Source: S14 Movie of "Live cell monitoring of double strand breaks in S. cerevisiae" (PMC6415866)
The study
The authors use fluorescently tagged proteins to follow DNA double-strand breaks in living budding yeast, and ask how several breaks in one nucleus are arranged and whether the recombination protein Rad52 or microtubules affect this.

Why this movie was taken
It is one of a set of short live recordings of cells with three breaks. Strain VE290 (wild type for RAD52) has three cutting sites for the HO endonuclease, on three different chromosomes; adding galactose switches on HO, and filming was done 3 h later. Ddc2, a DNA damage checkpoint protein that binds at or near broken DNA ends, is tagged with GFP (green); a bright green focus marks one or more breaks. The caption does not say which GFP version was used. Single panel, spinning disk confocal; z-stacks spaced 0.5 µm, presumably shown as maximum projections. The printed clock (min:s) runs from 00:00 to 09:30 over 20 frames, so about 30 s per frame. Scale bar 5 µm.

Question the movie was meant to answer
Over about ten minutes, do the number and positions of the Ddc2-GFP foci in a cell stay the same or change, and if so how?

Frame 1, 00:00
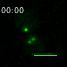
This budding yeast cell, probably a single large-budded one, is three hours into HO induction, with Ddc2 already gathered on damaged DNA. HO can cut three different chromosomes. In other work, nucleases then resect the broken ends, RPA coats the exposed single strands, and Ddc2 brings the kinase Mec1 to them. Mec1 signals through Rad53 to hold cells before anaphase, typically large-budded, while Rad52 helps load Rad51 for repair. A Ddc2-GFP focus therefore reports many Ddc2 molecules on resected DNA, and one focus can hold more than one break.

Three foci are visible: one bright, and two dimmer ones about 1 µm apart. Very faint Ddc2 in the cytoplasm outlines two rounded bodies, each about 5 µm wide, joined at a waist about 2 µm across. This looks like mother and large bud, though two touching cells are not excluded. The bright focus lies about 1 µm from the waist in one body, the pair 1 to 1.5 µm from it in the other, each in its own haze of probably unbound nuclear Ddc2. One nucleus spanning the neck would fit: in other work, DNA-damage arrest puts chromatin in both lobes of such a nucleus (PMC5365125). The bright focus could be one break with more Ddc2, or several clustered breaks.

The test is whether neighbouring foci stay apart, merge or split as the chromatin moves.

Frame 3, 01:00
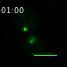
The two dimmer Ddc2 foci have drawn together into one elongated signal, so these breaks are not held at fixed positions. They close from about 1.1 µm apart to roughly 0.7 µm in the first 30 s, and by 01:00 they are linked, with a brighter end and a faint arm where the second focus was. A few tenths of a micrometre in 30 s is within what yeast chromatin can do, and in other work breaks make it more mobile. Random encounter is therefore enough to explain the approach; Rad52-dependent clustering or microtubule-driven movement is possible but untested here. The projection hides depth, so the foci may be partly overlapping rather than joined, and the faint arm could be Ddc2 moving out of focus.

The third focus stays bright and separate, shifting only about 0.2 µm. The haze around the pair now looks round and about 2 µm wide, which favours the pair sharing one nucleus or nuclear lobe, with the bright focus in another.

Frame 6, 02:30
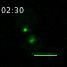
The two dimmer Ddc2 foci are sharing a small region without staying fused, so the contact seen at 01:00 was not a lasting merger. At 01:30 one spot is clearly brighter, but a broad, weaker arm still reaches about 0.8 µm to where its partner lay. At 02:00 a second, fainter spot is barely resolved, 0.7 to 0.9 µm away, and by 02:30 the two are once more joined in a short, slanted streak. Such changes within 30 s fit two damaged sites jostling by constrained chromatin motion, perhaps with brief contacts. A stable cluster that tumbles or stretches would also change its outline, and movement in depth could make one spot fade or overlap the other, so repeated binding and release is not shown.

The bright focus stays single and moves only about 0.2 µm, still about 2.7 µm from the pair on the other side of the waist. If it holds several breaks, they remain together at this resolution. No exchange occurs between the two regions, consistent with two lobes separated by the bud neck, or with separate nuclei.

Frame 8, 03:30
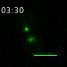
The two dimmer damaged sites keep rearranging within their shared region without settling into one compact focus, but they do not clearly come apart. At 03:00 their Ddc2 forms a single blurred, elongated patch. By 03:30 its brightest part has moved about 0.3 µm to one side of the haze, and a weaker shoulder extends 0.6 to 0.8 µm from it, with no dip between them. Unlike at 02:00, a second site is therefore suggested rather than resolved. Two sites confined close together fit, and so does one stretched cluster. The unequal brightness could come from depth, and does not by itself show Ddc2 leaving one break.

The bright focus stays compact and single, nearly still until 03:00 and then shifting about 0.25 µm toward the pair's side. Its distance to the brightest part of the pair falls from about 2.6 to 2.4 µm, while the pair's haze moves less than 0.1 µm. The foci have thus shifted mainly within their own compartments, which fits local chromatin motion and is not evidence that the breaks are being drawn together.

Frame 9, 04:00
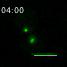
The two dimmer damaged sites have drawn closer again, so they keep moving within a confined space without settling into a fixed arrangement. The spot and weaker shoulder of 03:30 are now one short, brighter streak, about 0.7 µm long, with a hint of two unequal ends. It lies near the middle of a round haze about 2 µm wide, which strengthens the case for one nucleus or lobe holding both sites. The streak's axis is also steeper than the axis of the shoulder at 03:30, so two sites moving past each other or one linked cluster turning would both fit.

The bright focus stays single and moves about 0.3 µm, but its gap to the pair widens again to about 2.6 µm. The narrowing at 03:30 was therefore a fluctuation, not the start of an approach. Its own haze extends mostly away from the pair and the waist, so its break or breaks probably lie on the neck side of that lobe or nucleus.

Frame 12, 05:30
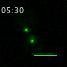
The two dimmer damaged sites have drawn in until most of their Ddc2 lies in one compact focus, so this cell now shows two main foci rather than three. At 04:30 a spot sits at one end of a faint extension, at 05:00 only a short arm remains, and by 05:30 a round spot about 0.6 µm wide is as bright as the distant focus. Two sites brought within the resolution limit would overlap and brighten this way. The whole region also brightens by about a fifth in the last 30 s, so better focus probably contributes, and a single site returning to focus while its partner stays dim is not excluded. The sites have repeatedly closed and stretched apart already, so one compact frame does not show lasting fusion.

The spot lies about 0.3 µm from the middle of its haze, on the side away from the bright focus and well inside the outline of the haze in this projection. The bright focus moves only 0.1 to 0.2 µm and stays single. The gap of about 2.8 µm shows no convergence between the two regions.

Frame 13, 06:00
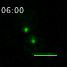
The paired sites have kept most of their Ddc2 in one compact focus for a second frame, so the closed arrangement has lasted at least 30 s. Close association of the two damaged sites would explain this, but so would one site lying out of focus. A faint arm reaches from the spot back into the haze, perhaps Ddc2 on the partner site or just unbound nuclear protein. The spot has moved 0.2 to 0.3 µm sideways and sits 0.3 to 0.4 µm off-centre in its haze, so the joined sites are still mobile.

The distant focus hardly changes position but looks slightly drawn out and less sharp. Two breaks inside it could be loosening, but movement or blur during the z-stack could do the same, and no second spot is resolved. The gap between foci widens to nearly 3.0 µm, mainly because the joined spot has moved within its own haze. This is further evidence against the two regions converging.

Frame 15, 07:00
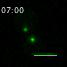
The two paired damaged sites now share one round, compact Ddc2 focus, and it has become the brightest in the cell. The signal broadens slightly at 06:30, then tightens by 07:00, with no second spot resolved. One compact spot has therefore dominated for about 90 s, longer than any closed arrangement before it, which makes close association more likely. Total Ddc2 signal in the region is about the same as at the start, while its core is about 40% stronger. Gathering of both sites' Ddc2 into one place thus explains the brightening better than added Ddc2, though focus may contribute.

This focus has moved about 0.4 µm inward since 06:00 and now sits at the middle of its nuclear haze, at least in projection.

The distant focus dims over the same minute while barely moving. General bleaching cannot explain opposite changes in the two foci; movement in depth could, and loss of Ddc2 is possible but unproven. It stays single, so 06:00's possible loosening gains no support. The gap between foci returns to about 2.6 µm, within its earlier range.

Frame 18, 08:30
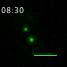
The two paired damaged sites stay together as one compact Ddc2 focus. No partner has been clearly resolved since 05:30, so the closed state has lasted about three minutes, whereas the sites kept stretching apart during the first five. The core stays brighter than it was then while total Ddc2 signal in the region is unchanged, as expected if both sites' Ddc2 has gathered. Close association, perhaps clustering, is now the better reading. Two sites stacked in depth would also look like one spot, however, so a permanent link is not shown. The focus shifts by only 0.1 to 0.2 µm per frame and remains near the middle of its haze.

The distant focus regains brightness at 07:30, weakens at 08:00 and partly recovers by 08:30. Its dimming at 07:00 was therefore probably fluctuation, for example from depth, rather than lasting Ddc2 loss. It remains single. The gap is about 2.5 µm at 07:30 and 08:00, then 2.6 µm, so the two regions still do not converge.

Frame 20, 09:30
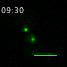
The two paired damaged sites end the movie still sharing one main Ddc2 focus, about four minutes after it formed. The focus is round and compact at 09:00, then at 09:30 it is dimmer and broader and its surrounding signal more drawn out, with no second spot resolved. The sites may be starting to separate, but one blurred frame cannot show it. The focus also moves about 0.3 µm and ends slightly off-centre in its haze, so its central position since 07:00 was not a fixed one.

The distant focus becomes the brightest again while moving only about 0.1 µm. Across the movie the two regions' foci tend to brighten and dim in opposition, which favours changes in depth over lasting Ddc2 gain or loss.

Over ten minutes, then, resolved foci fall from three to two through local, initially reversible closure of neighbours. The bright focus stays 2.4 to 2.9 µm from the centre of the pair's haze, on opposite sides of the waist. That distance does not lengthen as an anaphase spindle would make it, which fits a nucleus held at the neck before anaphase. This one cell cannot say whether Rad52 or microtubules contribute.

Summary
In this yeast, three hours into HO induction, Ddc2 has gathered on damaged DNA. In other work, Ddc2 brings the kinase Mec1 to RPA-coated, resected ends to sustain checkpoint arrest, so each focus marks one or more breaks under processing. Faint cytoplasmic Ddc2 outlines two bodies about 5 µm wide joined at a waist, probably mother and large bud. At 00:00 three foci are visible: two dim neighbours about 1 µm apart in one nuclear haze, and a bright focus about 2.7 µm away, across the waist. The neighbours close by 01:00, are barely resolved at 02:00, form a streak at 02:30, stretch at 03:30 and close at 04:00. From 05:30 to 09:30 one compact focus dominates, loosening slightly at the end. Constrained chromatin motion with chance encounters is enough to explain the early changes. The later four-minute closure, with a brighter core but unchanged total Ddc2 signal in that region, suggests more stable association, though hidden depth prevents proof. The distant focus stays single, 2.4 to 2.9 µm from the centre of the other haze.

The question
The movie answers this partly. The number of resolved Ddc2 foci changes from three (clearly at 00:00, weakly at 00:30 and 02:00) to two (05:30 to 09:30), through local and at first reversible closure of two neighbours. Positions shift by up to a few tenths of a micrometre between frames, but the distant focus never joins the pair or visibly splits. The count per cell assumes that the two bodies are mother and bud; if they are separate touching cells, one goes from two foci to one and the other keeps one. Projection cannot distinguish true joining from overlap or a partner out of focus, and Ddc2 does not identify which breaks a focus contains.

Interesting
1. The foci lie in two hazes on either side of the waist. This is probably one arrested nucleus spanning the bud neck, which would keep breaks in different lobes from meeting. In other work, arrested nuclei span the neck and chromatin passes between the lobes every 5 to 15 minutes (PMC5365125); no focus crosses here. The distance between the regions does not grow, which argues against anaphase. I am fairly sure of two compartments, moderately sure they belong to one cell. Brightfield plus a nuclear envelope marker would decide.

2. The distant focus moves about 0.1 µm per frame on average, while the joined focus moves about 0.2 µm and wanders over twice the range. The distant site may be tethered, or confined in a small lobe beside the neck. My confidence is low, with one cell and no depth tracking. Three-dimensional tracking against a nuclear pore marker, with and without Mps3 anchoring or microtubules, would test it.

3. Closure lasts about four minutes after earlier closures that loosened within a minute or so. This could mean chance contact matures into a cluster; in other work, Rad52 droplets at different damage sites fuse with the help of nuclear microtubules (PMC7000754), which this movie cannot test. My confidence is low to moderate. Differently coloured arrays beside two cut sites, imaged faster in many RAD52 and rad52Δ cells, would measure contact lifetimes.

